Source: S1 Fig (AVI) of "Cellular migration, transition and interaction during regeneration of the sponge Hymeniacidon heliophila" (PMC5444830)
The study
The authors place paired glass coverslips inside a cut in the sponge Hymeniacidon heliophila and leave it in the sea for at least four days, so that internal tissue attaches to the glass. The coverslip is then taken out and kept in a dish of seawater as an organotypic culture. They use it to study cell behaviour in the first 20 h of regeneration. The attached tissue includes a flat basal epithelial layer on the glass, cells of mesenchymal type lying over it, and mineral spicules; thickness and cell density vary from place to place.

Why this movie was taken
It is the low-magnification overview of an untreated culture, starting at the initial stage of regeneration. Transmitted-light image in grey, single panel; no dye is mentioned for this movie. Inverted microscope, natural seawater, 18–20 °C, one image every 10 min. The printed clock appears to be hours:minutes and runs from 00:00 to 10:50 (the text mentions 6.7 h of monitoring, so the clock is followed here). Scale bar 100 µm.

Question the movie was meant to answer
How do the cells and the tissue as a whole behave on the coverslip during the first hours, and does the outline of the tissue change?

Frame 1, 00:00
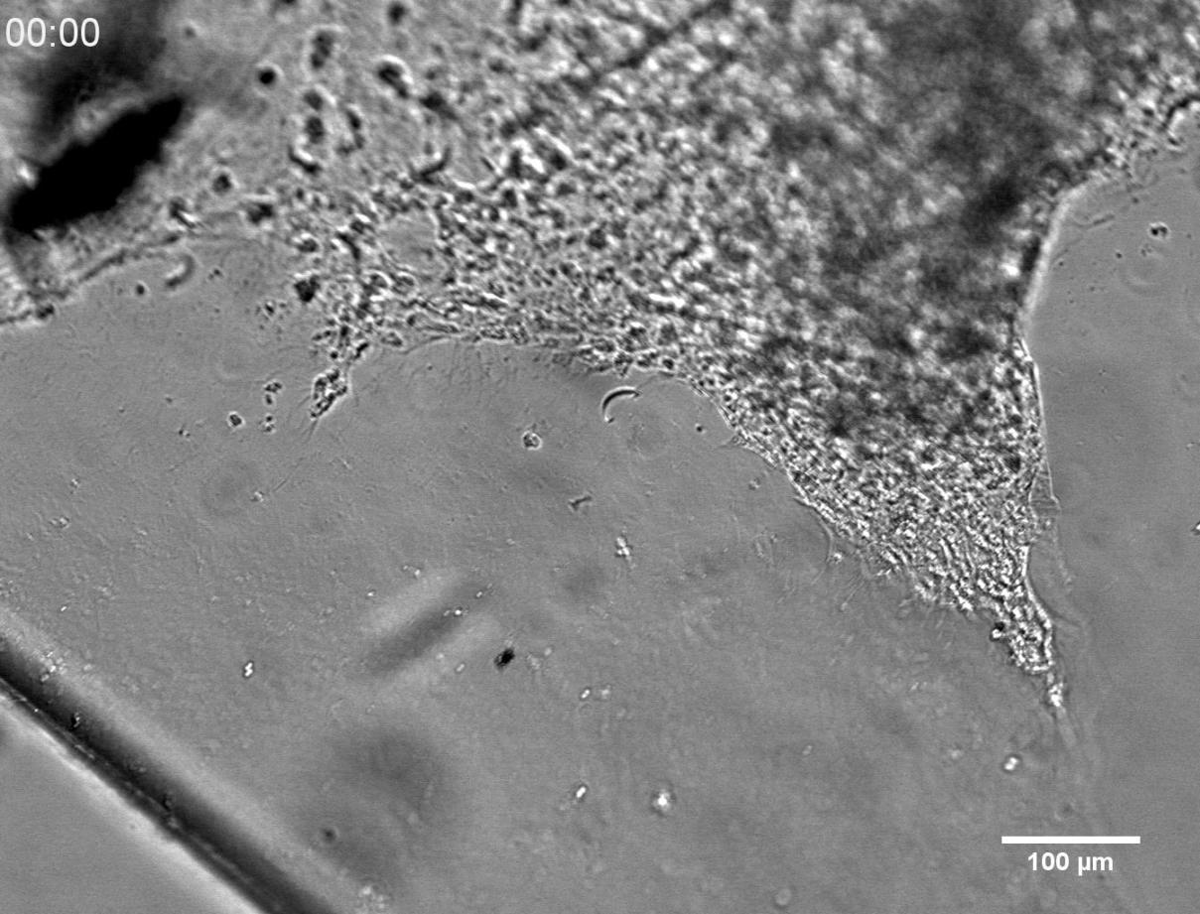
A fragment of sponge interior, freshly separated from its parent, now has to heal on glass without nerves, muscle or circulation. Its flat basal epithelium (the basopinacoderm) grips the coverslip. In sponges generally, such cells secrete and pull on the collagenous matrix, while amoeboid mesenchymal cells, including the stem-like archaeocytes, crawl through it and supply material for repair. Spicules normally stiffen the body. The culture asks whether these cells, left alone, spread, migrate or draw the tissue together, and whether its margin moves as a result.

At this starting point the mesenchymal cells are crowded and several layers deep in the body of the fragment, where the tissue blocks light and single cells cannot be resolved. They thin out to scattered, separate cells on one flank. The margin curves inward between anchored points and tapers into a long, pointed tip, a shape that suggests a sheet under tension between adhesions, though a single frame cannot prove it. Along one side of the taper, a thin, nearly cell-free film fringes the dense cells, probably basal epithelium or matrix. Fine threads beyond the margin could be cell protrusions, retraction fibres or matrix strands. Whether this edge will advance or withdraw is still open.

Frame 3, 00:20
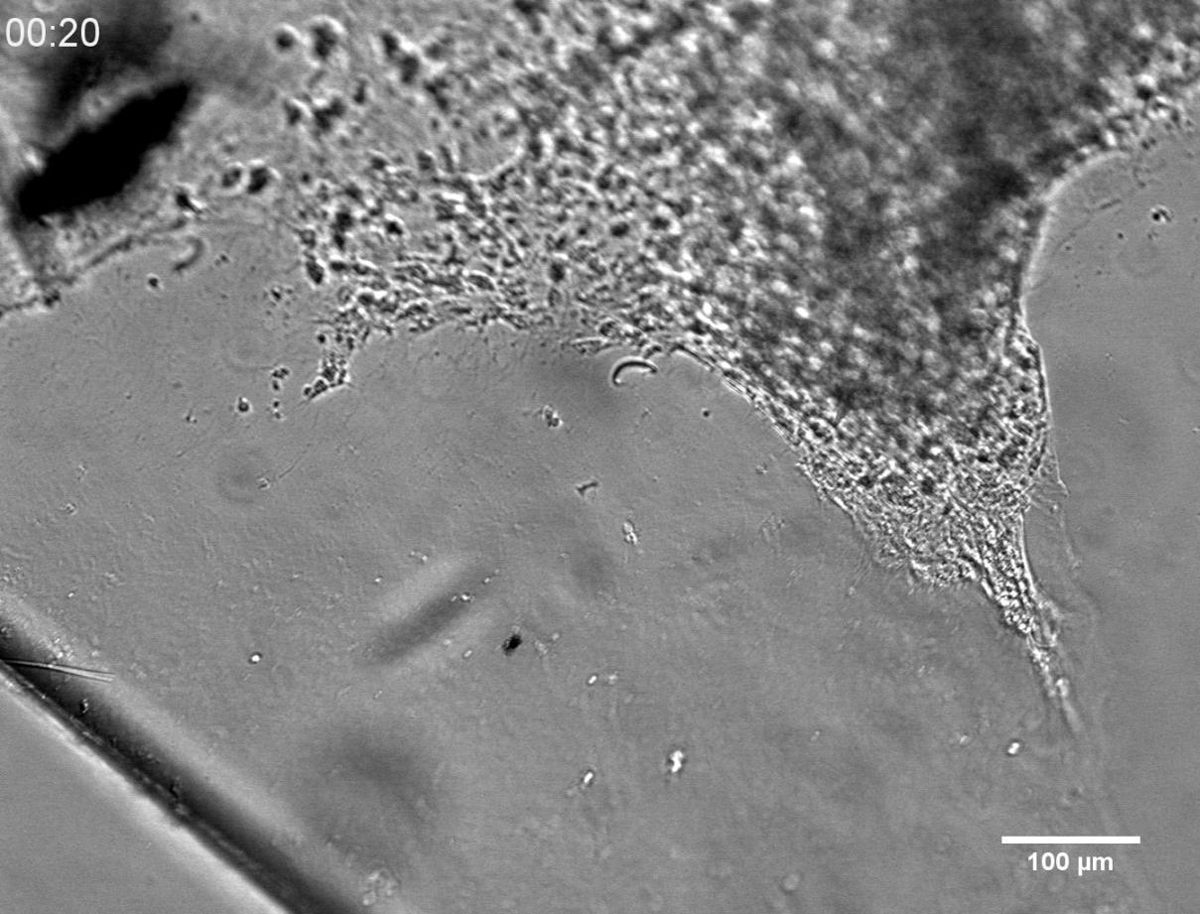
The fragment stays anchored at its tip while its cells rearrange and parts of its outline begin to withdraw. The clearest change is at the pointed end, where the cells draw together from a broad wedge into a narrow strand, many of them aligned along its axis, while its far tip stays attached. The flanking film and fine threads stay outside the strand and are more exposed, so the dense cells have withdrawn sideways from them. This strengthens the idea of tension between adhesions, probably from actomyosin contraction of cells attached to the matrix, though active crawling toward the body could also narrow the strand.

Once the general shift of the field is discounted, the inward-curving margins on both sides of the body have already retreated roughly 5-10 µm, whereas the edge that grips the glass beside the taper and the lower edge of the sparse flank have not moved measurably. Retreat is therefore uneven, starting where the margin spans free between holds. On the sparse flank, individual cells change position and neighbours within 20 minutes, fitting amoeboid motility. The thick interior now reaches closer to the base of the strand, perhaps because cells are piling up there, but a focus change could exaggerate this.

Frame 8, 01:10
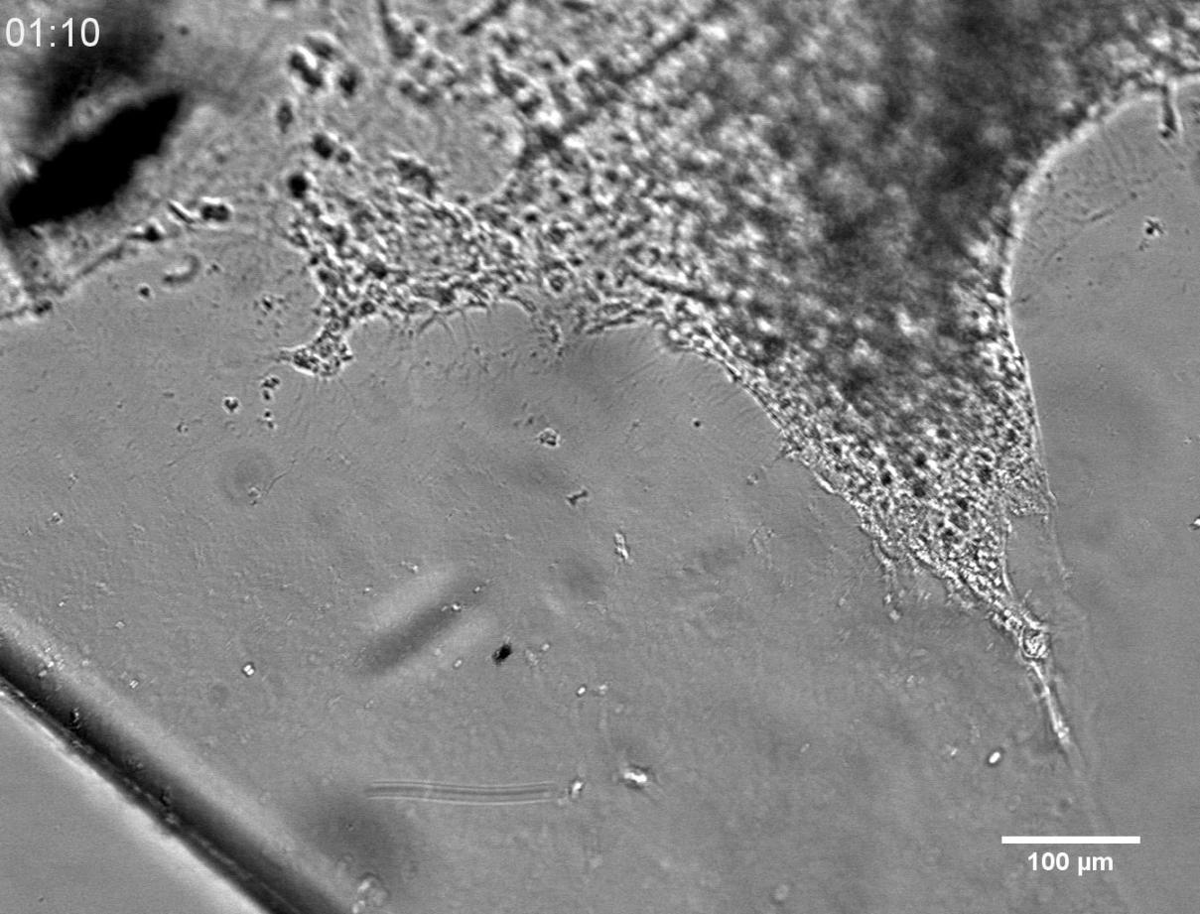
The tissue is now shortening between its anchors. Relative to debris on the glass, the inward-curving margins withdraw a further 10-25 µm in 50 minutes, while the tip of the taper stays attached, so the retreat begun in the first 20 minutes continues. It leaves fine threads roughly perpendicular to the edge, which suggests retraction fibres or matrix strands still stuck to the glass. Bowing between fixed points fits actomyosin pulling on the basal epithelium and its matrix. Cells crawling inward could contribute.

At the tip, the strand thins as cells collect into a bead partway along it, leaving a slender, nearly cell-free thread beyond. Cells have also drawn away from the film beside the taper, opening a clear notch.

On the sparse flank, mesenchymal cells gather into denser tracts around an enlarging clear patch, suggesting local aggregation rather than even dispersal. A straight dark bar that was faintly visible at the start is now sharper, and a second one appears nearer the margin. They are probably spicules shifted or uncovered by this rearrangement, though focus may contribute.

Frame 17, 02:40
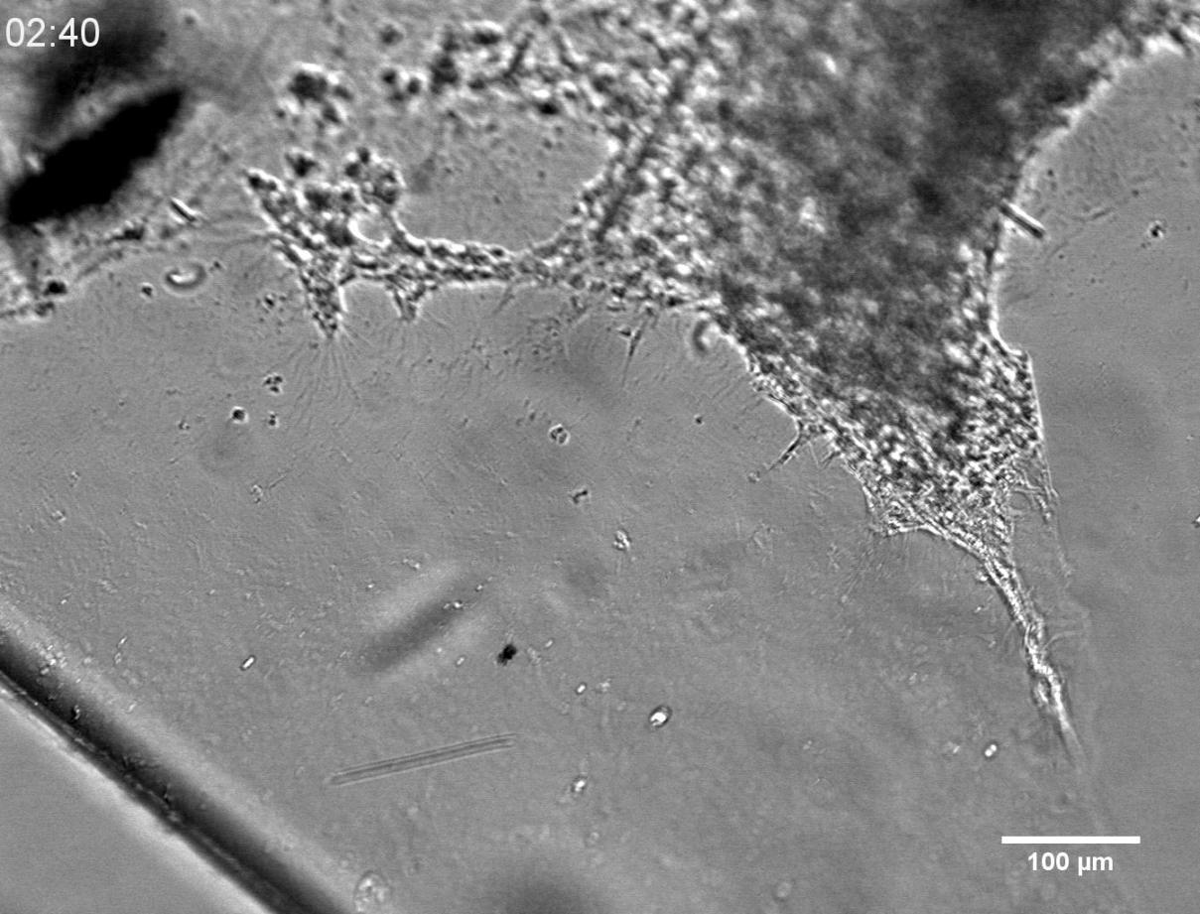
The tissue keeps drawing in, but now unevenly, gathering cells into cords between fixed anchors. On the sparse flank, the clear patch widens steadily to roughly 150 µm, and the broad band of mesenchymal cells below it condenses into a bridge a few cells thick. This bridge ends in a cluster whose pointed feet hold the glass through a fan of fine threads. The threads converge on the feet, as expected of loaded adhesions, so contraction probably acts alongside cell crawling.

At the taper, the cell mass withdraws toward the body while the tip holds, so the strand lengthens at the base's expense. The bead persists until 01:40 but is gone by 02:00, with its cells apparently strung out along the strand; it was a passing cluster.

The opposite margin loses its smooth curve and forms a sharp step, while short spikes remain along the near edge, probably where adhesions resist. Darkening behind that edge suggests thickening, though focus may contribute.

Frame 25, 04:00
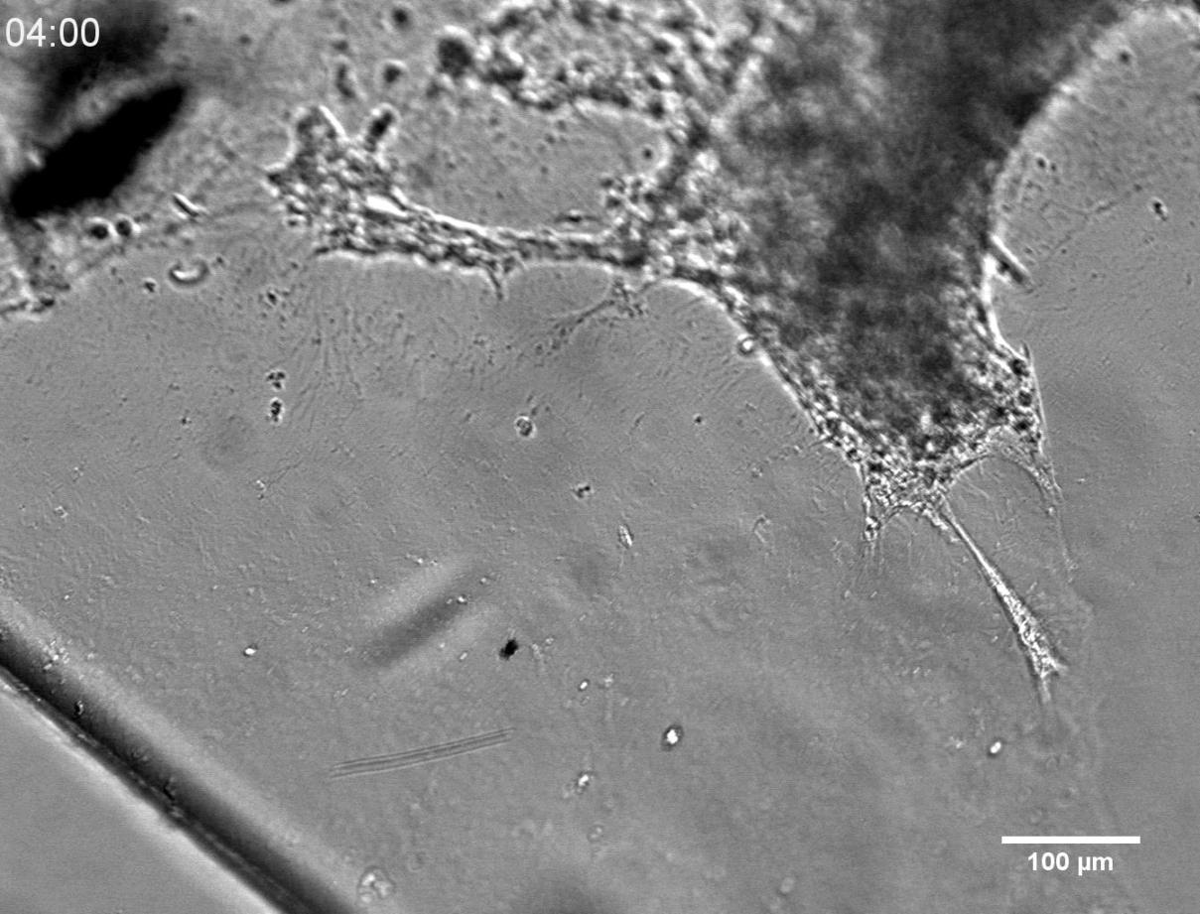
The tissue keeps contracting, and now some of its anchors give way. Between 02:50 and 03:10 the far tip of the strand slips roughly 50 µm back toward the body, then holds again. This abrupt slip and re-catch looks like adhesions, or the matrix they grip, failing under load; steady crawling alone explains it less well. Cells then drain from the strand's base and collect near its end, leaving a slender neck. The body's blunt end draws up into arches between three remaining attachments.

Along the near margin, the short spikes have disappeared and the edge is smoother, having retreated about 10-15 µm along its upper part and only a few micrometres lower down, as expected when local adhesions release and tension evens out. On the sparse flank, the pointed feet have withdrawn, leaving threads on the glass. The bridge stretches to about 175 µm as the body pulls away, and its cells line up in parallel cords. The interior is darker and narrower, so displaced cells are probably stacking there, though focus may contribute.

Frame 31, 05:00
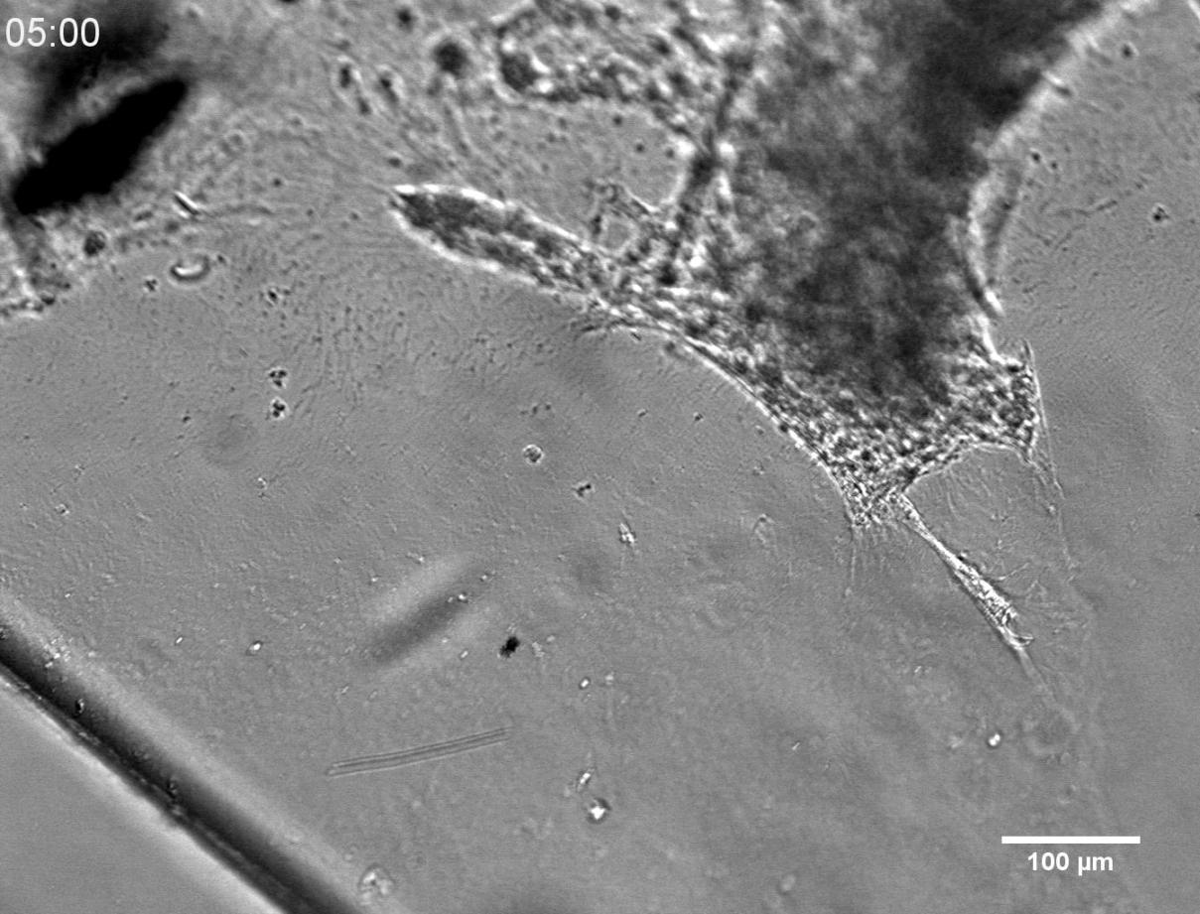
The bridge on the sparse flank now loses its outer hold and is reeled in. Its end cluster creeps about 15 µm toward the body until 04:30, then speeds up, covering about 40 µm in the last ten minutes. As its arms and mid-span foot fold in, the cells pack into a shorter, thicker, smooth-sided tongue, leaving fine threads on the glass. This acceleration fits load passing to ever fewer adhesions, with actomyosin tension and cell cohesion probably compacting the freed end.

The body, meanwhile, shifts rather than simply shrinks. Its opposite margin withdraws by up to about 20 µm, while the near margin moves outward by 20-35 µm into a shallower arc, beyond where it stood at 02:40. Resolvable cells occupy a wider zone there, some aligned along the edge, so they may be spreading or being drawn taut between bridge and blunt end. The strand keeps its length but is carried sideways, its tip slipping about 25 µm, so both ends are yielding together.

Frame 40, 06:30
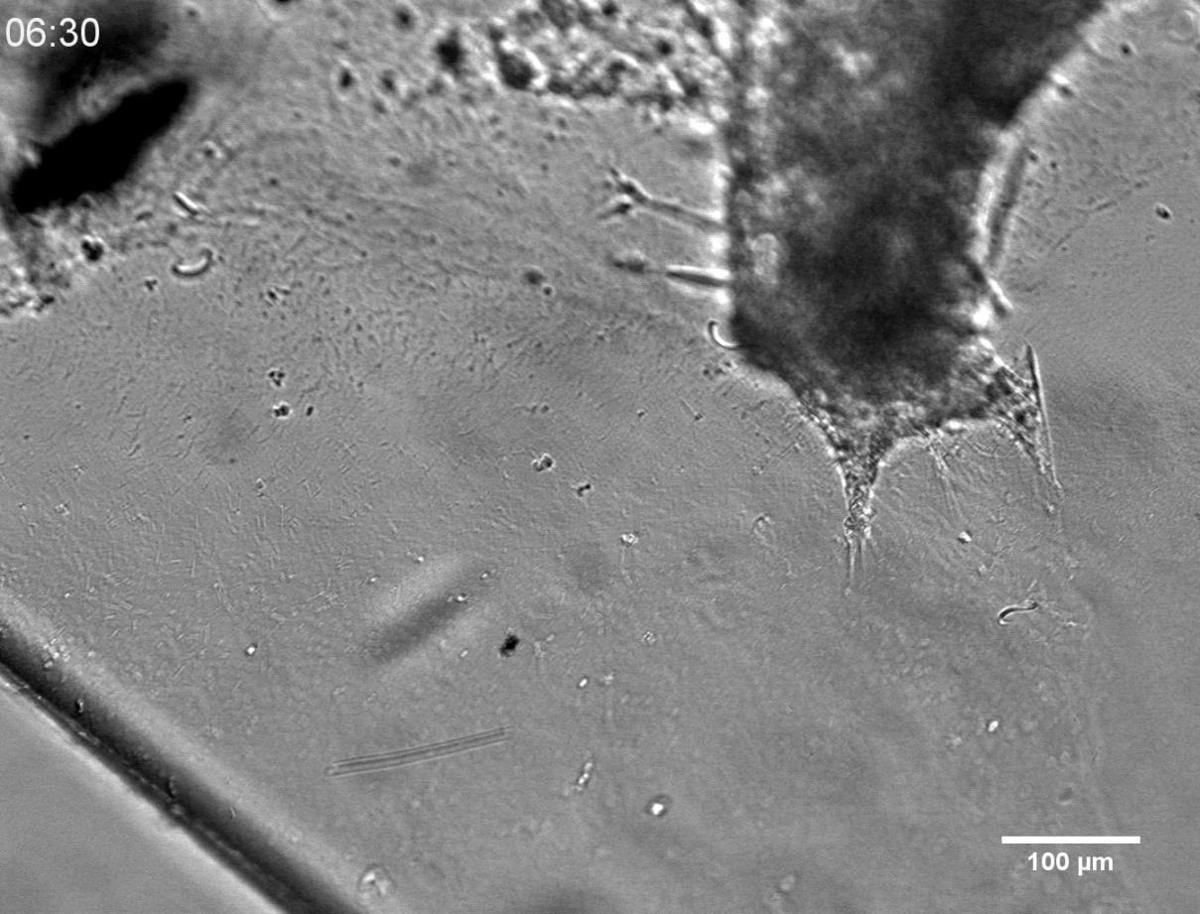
The body now reclaims its outlying extensions as their last holds fail. The freed tongue on the sparse flank recoils first: by 05:20 its end has come in by nearly 200 µm and rounded into a dark knob, which the body absorbs more slowly by about 06:00. The fast recoil fits release of tension stored by actomyosin and matrix; the slower rounding and merging suggests cohesive cells minimising their exposed surface.

The strand shortens gradually until 05:40, then loses its distal hold and springs in by roughly 70 µm within the next ten minutes. Its cells withdraw into the remaining foot. A small curved body that was already at the strand's tip by 04:50 is left on the glass; it later turns without changing shape, so it is probably stiff debris or a small spicule rather than slack fibre. The foot then narrows into a spike with threads beyond it, so it is probably carrying more of the load.

The near margin retreats again, by roughly 10-30 µm and most where the bridge had joined, favouring taut stretching over spreading at 05:00. The flank becomes steep and smooth, exposing thin projections, probably spicules or taut cell-matrix strands. The darker interior suggests further stacking of cells.

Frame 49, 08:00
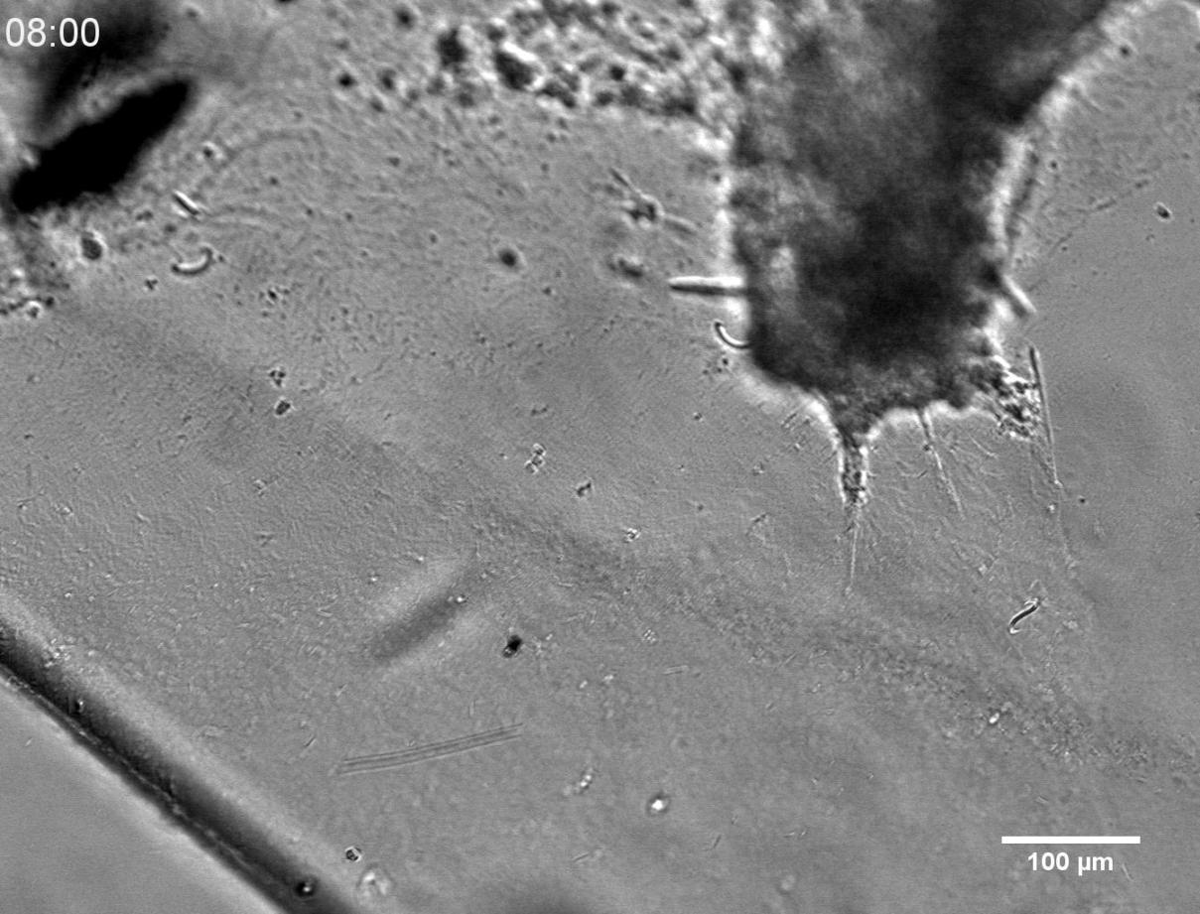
The fragment has entered a slower phase, compacting against its few remaining anchors with no abrupt slip. The central foot narrows steadily into a slender spike, and its cells withdraw about 20 µm toward the body. The threads beyond keep their far attachment and merge into what looks like a single strand. Cells therefore retreat faster than the fibres they grip, probably by actomyosin pulling along a persistent matrix or retraction fibre. The opposite corner also draws in, leaving a granular clump beside a stationary spicule. A thin spike sharpens between these two anchors.

The dark interior spreads almost to the blunt edge, where single cells were resolvable at 06:30, probably through stacking, though focus may contribute.

Near the blunt end, the sparse-flank margin withdraws about 10 µm while the opposite side moves outward similarly, carrying its embedded spicule with it, so the body is mostly being carried sideways, not narrowing. This separates the two projections left open at 06:30: the straight one moves with the tissue, as an embedded spicule would, while the outer arm of the forked one stays on the glass. Its two lumps gather into one knot and its link to the body thins to a faint thread, fitting a cell-matrix strand still being stretched.

